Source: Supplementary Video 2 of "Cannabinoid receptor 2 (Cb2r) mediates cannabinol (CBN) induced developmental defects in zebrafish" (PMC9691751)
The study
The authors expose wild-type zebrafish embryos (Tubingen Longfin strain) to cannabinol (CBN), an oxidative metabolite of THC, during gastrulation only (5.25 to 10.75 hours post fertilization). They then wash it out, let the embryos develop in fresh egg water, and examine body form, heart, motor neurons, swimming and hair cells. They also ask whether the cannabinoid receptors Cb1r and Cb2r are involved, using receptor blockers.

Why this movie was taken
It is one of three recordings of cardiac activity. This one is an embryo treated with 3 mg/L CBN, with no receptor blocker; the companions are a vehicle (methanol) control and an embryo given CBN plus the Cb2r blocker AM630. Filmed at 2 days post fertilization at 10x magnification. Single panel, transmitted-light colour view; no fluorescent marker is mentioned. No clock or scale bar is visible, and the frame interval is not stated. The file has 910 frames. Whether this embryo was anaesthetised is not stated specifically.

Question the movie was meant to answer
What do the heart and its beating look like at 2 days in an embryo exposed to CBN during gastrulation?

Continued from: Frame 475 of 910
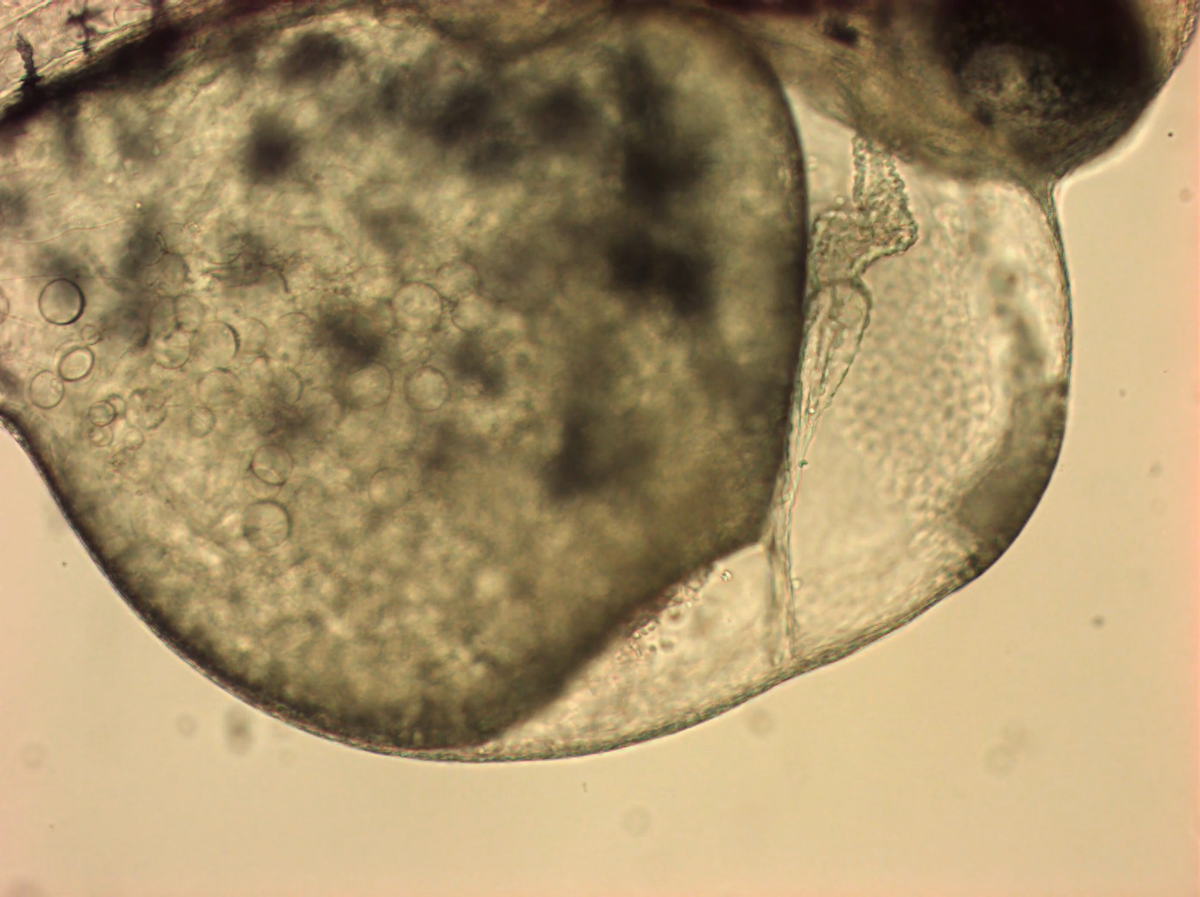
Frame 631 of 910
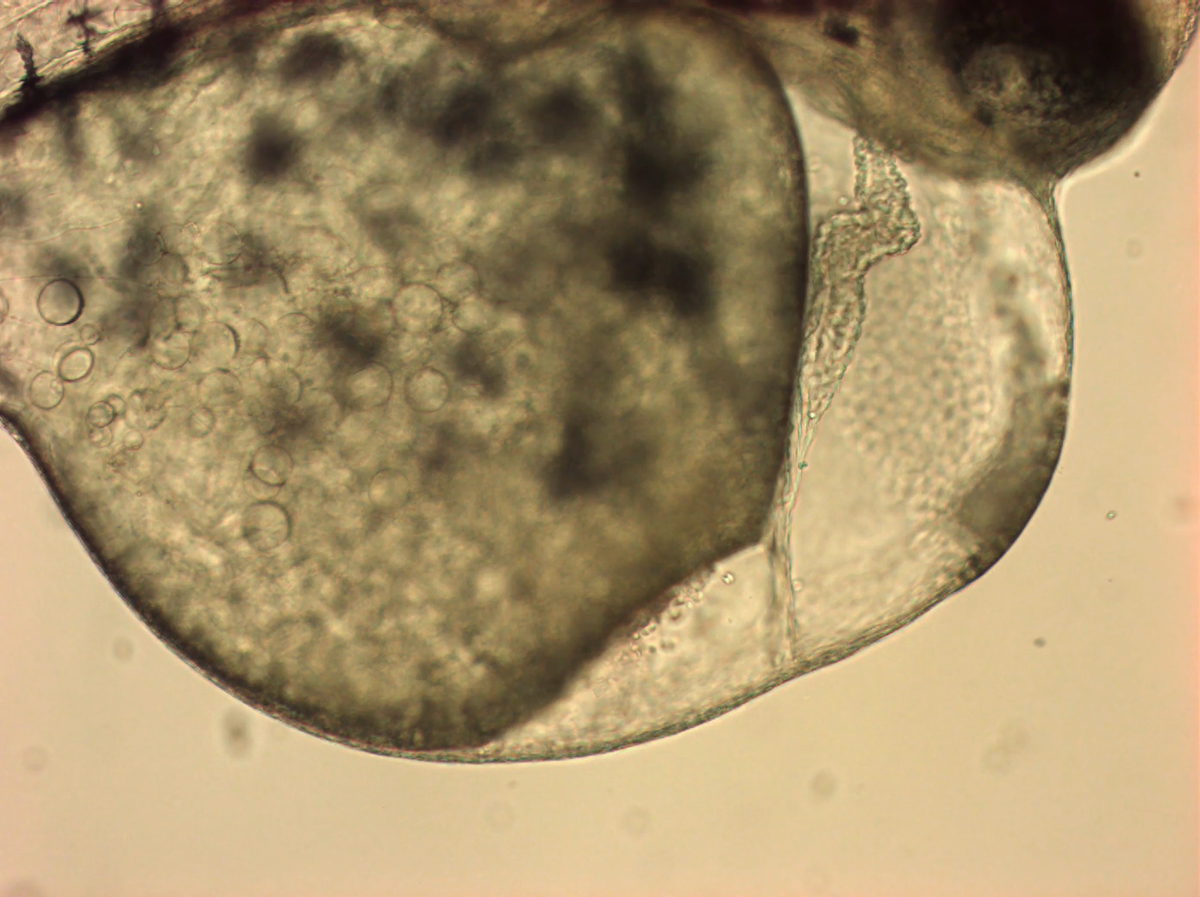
The heart is still beating in the same stretched, edematous state, with no visible change in its rhythm, its poor looping or the fluid around it. The current frame catches it after ventricular relaxation, as the next atrial contraction begins in the venous half. The bulge last formed about 130 frames after the one in the previous frame, which fits four beats of about 33 frames, so pacing remains regular.

Within the latest beat followed, the venous half of the atrium broadens first, and the ventricle starts to compact about 7 frames later, roughly a fifth of a cycle. That lag fits travel along the atrium plus slow conduction through the atrioventricular canal, which in other zebrafish hearts lets the atrium empty first. Here the ventricle is already starting to move as the bulge rounds up against the junction, so the atrium gets little or no time to empty before the ventricle pulls. No blood cells cross, and those beside the yolk stay put, so correct order does not produce visible output.

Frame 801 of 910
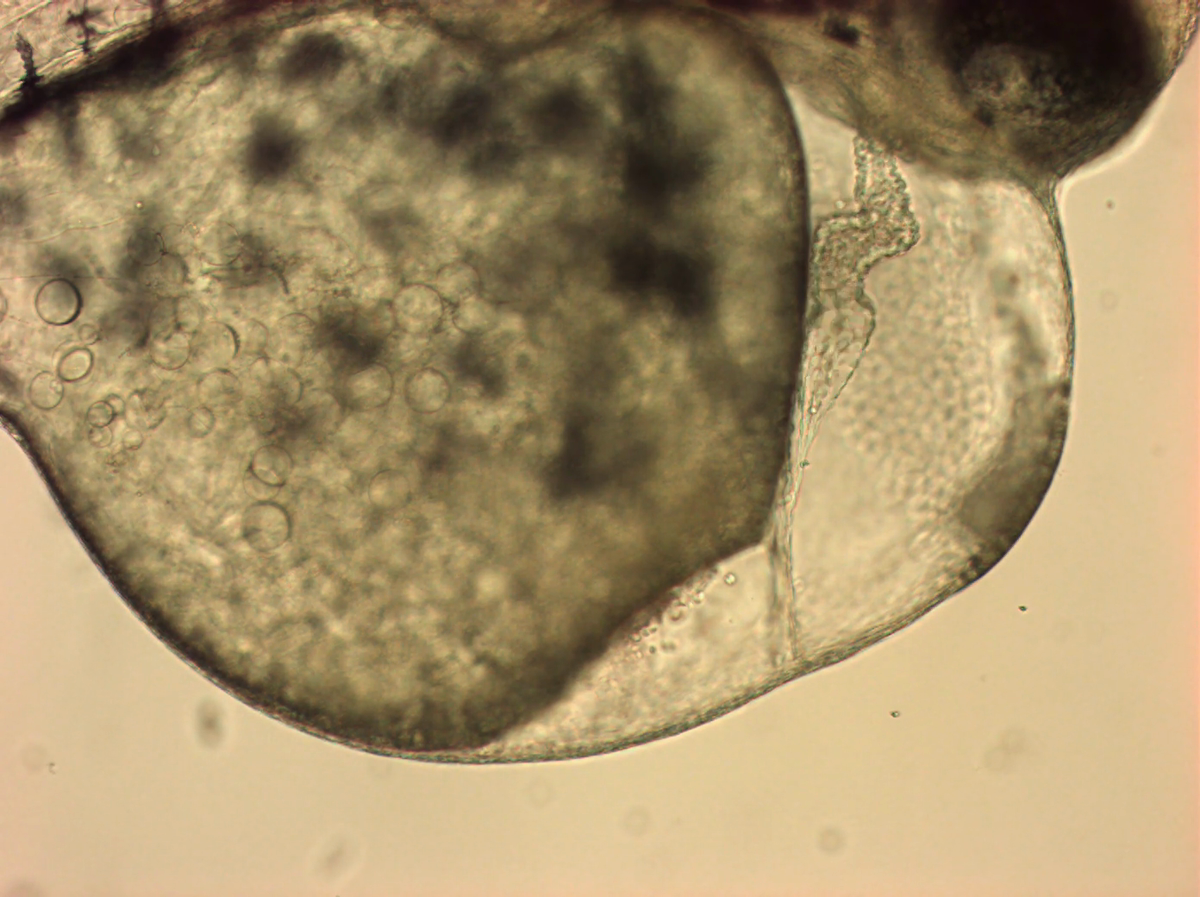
The heart keeps the same regular beat in a stretched, edematous state, with no visible recovery or decline. The atrium is again swollen against the atrioventricular junction, as it was 34 frames earlier. Counting back to frame 9 gives about 24 beats of 33 frames, with none dropped, so pacing has stayed steady throughout.

This beat adds to the evidence on output. The atrium's rounded, clear bulge is still there when the ventricle is about halfway through its shortening, and it flattens only as the atrium is drawn out long. The atrium therefore probably still holds fluid, or a still-contracted cuff of muscle and jelly, when the ventricle starts to contract. That fits poor emptying, with fluid spreading back along the chamber, although a small forward flow of plasma cannot be excluded.

Blood cells still lie beside the yolk. Muscle contraction and conduction persist, so poor filling and chamber shape remain the likelier limits on circulation. This embryo alone cannot show how CBN, or either receptor, caused them.

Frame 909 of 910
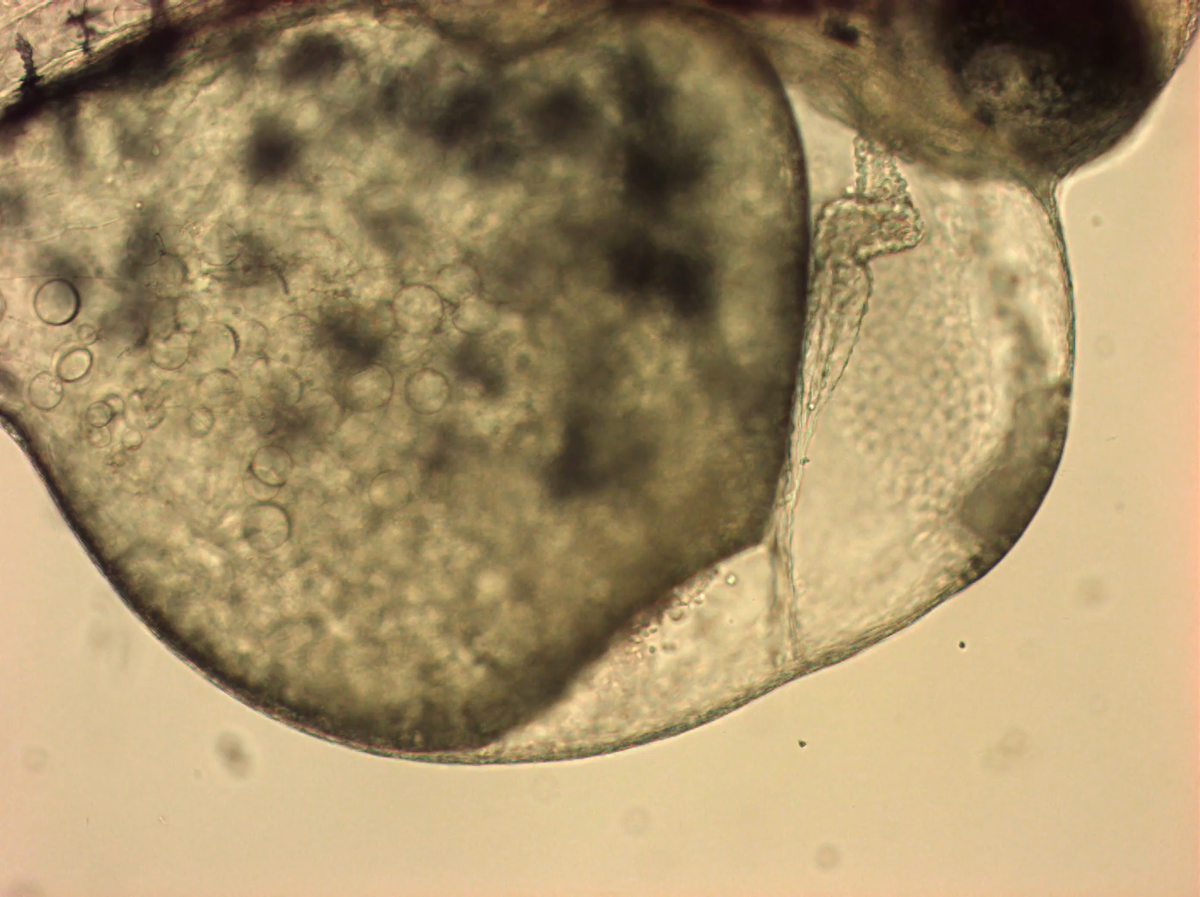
The heart ends the movie in the same state, with regular pacing and conduction but no visible circulation. The ventricle is now about two-thirds of the way through its shortening: it is compacting toward the outflow, while the atrium has lost its rounded end and is being drawn into a sleeve. Ventricle and atrium were at nearly this phase 34 frames ago, so the beat length still holds.

In the cycle between, the ventricle stays short and then lengthens, the atrium broadens and crowds from its venous half, and its bulge reaches the atrioventricular junction. The bulge is still rounded as the ventricle starts to shorten, then flattens within a few frames. This again suggests that the atrium empties poorly, and its disappearance probably owes as much to passive stretch as to forward flow.

Cells beside the yolk have not moved on, and the edema persists. In this CBN-treated embryo, excitable, contracting muscle formed, but heart shape and filling appear defective. Whether edema or weak pumping came first remains unresolved.

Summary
A zebrafish heart normally fills from veins crossing the yolk. Venous-pole pacemaker cells trigger the atrium, conduction slows at the atrioventricular canal, and the ventricle then ejects. In this CBN-treated embryo, that sequence persists mechanically in a badly shaped heart. From frame 1, severe edema surrounds a thin, poorly looped strand stretched along the yolk.

Each beat starts with the venous half of the atrium broadening as the atrium shortens by about a tenth (frame 35). A bulge then travels to the atrioventricular junction (frames 9, 175, 475, 801), and the ventricle starts to shorten as it arrives, some 7 frames after atrial onset. The ventricle is short by frame 17 and relaxed around frame 27, then rests briefly. One cycle takes 33 frames, so about 27 beats fit in the movie, with none dropped and no loss of stroke. Time in seconds is unknown.

No blood cells visibly cross the chambers, and those beside the yolk stay put. The yolk edge and body wall shift slightly together with a steady gap, so the embryo drifted and that fluid space did not visibly grow or drain.

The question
The movie answers partly. In this embryo the heart is stretched, thin and poorly looped inside a swollen pericardial cavity (frames 1, 631), yet it beats regularly, atrium before ventricle (frames 9–35, 175, 801, 909). Visible circulation is absent, although clear plasma flow cannot be excluded. In the companion control, compact overlapping chambers fill a small pericardial space and blood crosses them with each beat; blood also moves through the heart in the CBN plus AM630 embryo.

Heart rate cannot be given without the frame interval, and anaesthesia, if used, could alter it. A beat takes about 16.5 frames in the control file and 18 in the AM630 file, so this heart beats about half as fast if all three were recorded and play at the same speed, which is not stated. In related work, THC or CBD during gastrulation also slowed the 2-day heart (PMC6043604). One embryo per condition shows what the heart looks like, not how often this happens or that CBN, Cb1r or Cb2r caused it, and not whether edema or poor pumping came first.

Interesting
First, the atrium still holds a rounded bulge when the ventricle starts to shorten, and until it is about halfway (frames 631–909). The atrioventricular canal may be narrowed or leaky, so fluid sloshes backward; reversing flow there is normal before valve leaflets form (PMC2773122), but here no forward flow is seen. I am fairly sure of the timing, less of the cause. Fluorescent plasma tracer with an endocardial reporter would show flow direction and canal shape.

Second, the atrium-to-ventricle order survives severe stretching (frames 475, 631). Pacemaker and canal identity may be set independently of looping. I am fairly confident of the order, but not of the mechanism. Calcium or voltage imaging, plus staining for Isl1 and for the canal markers bmp4 and tbx2b, would test it.

Third, small round cells rest in a separate fluid space beside the yolk (frames 1, 909). They could be blood stalled in a dilated common cardinal vein that connects poorly to the atrium, or cells leaked into yolk edema. I am unsure which. Combining gata1 and kdrl reporters would tell, and draining the edema would test whether filling recovers.

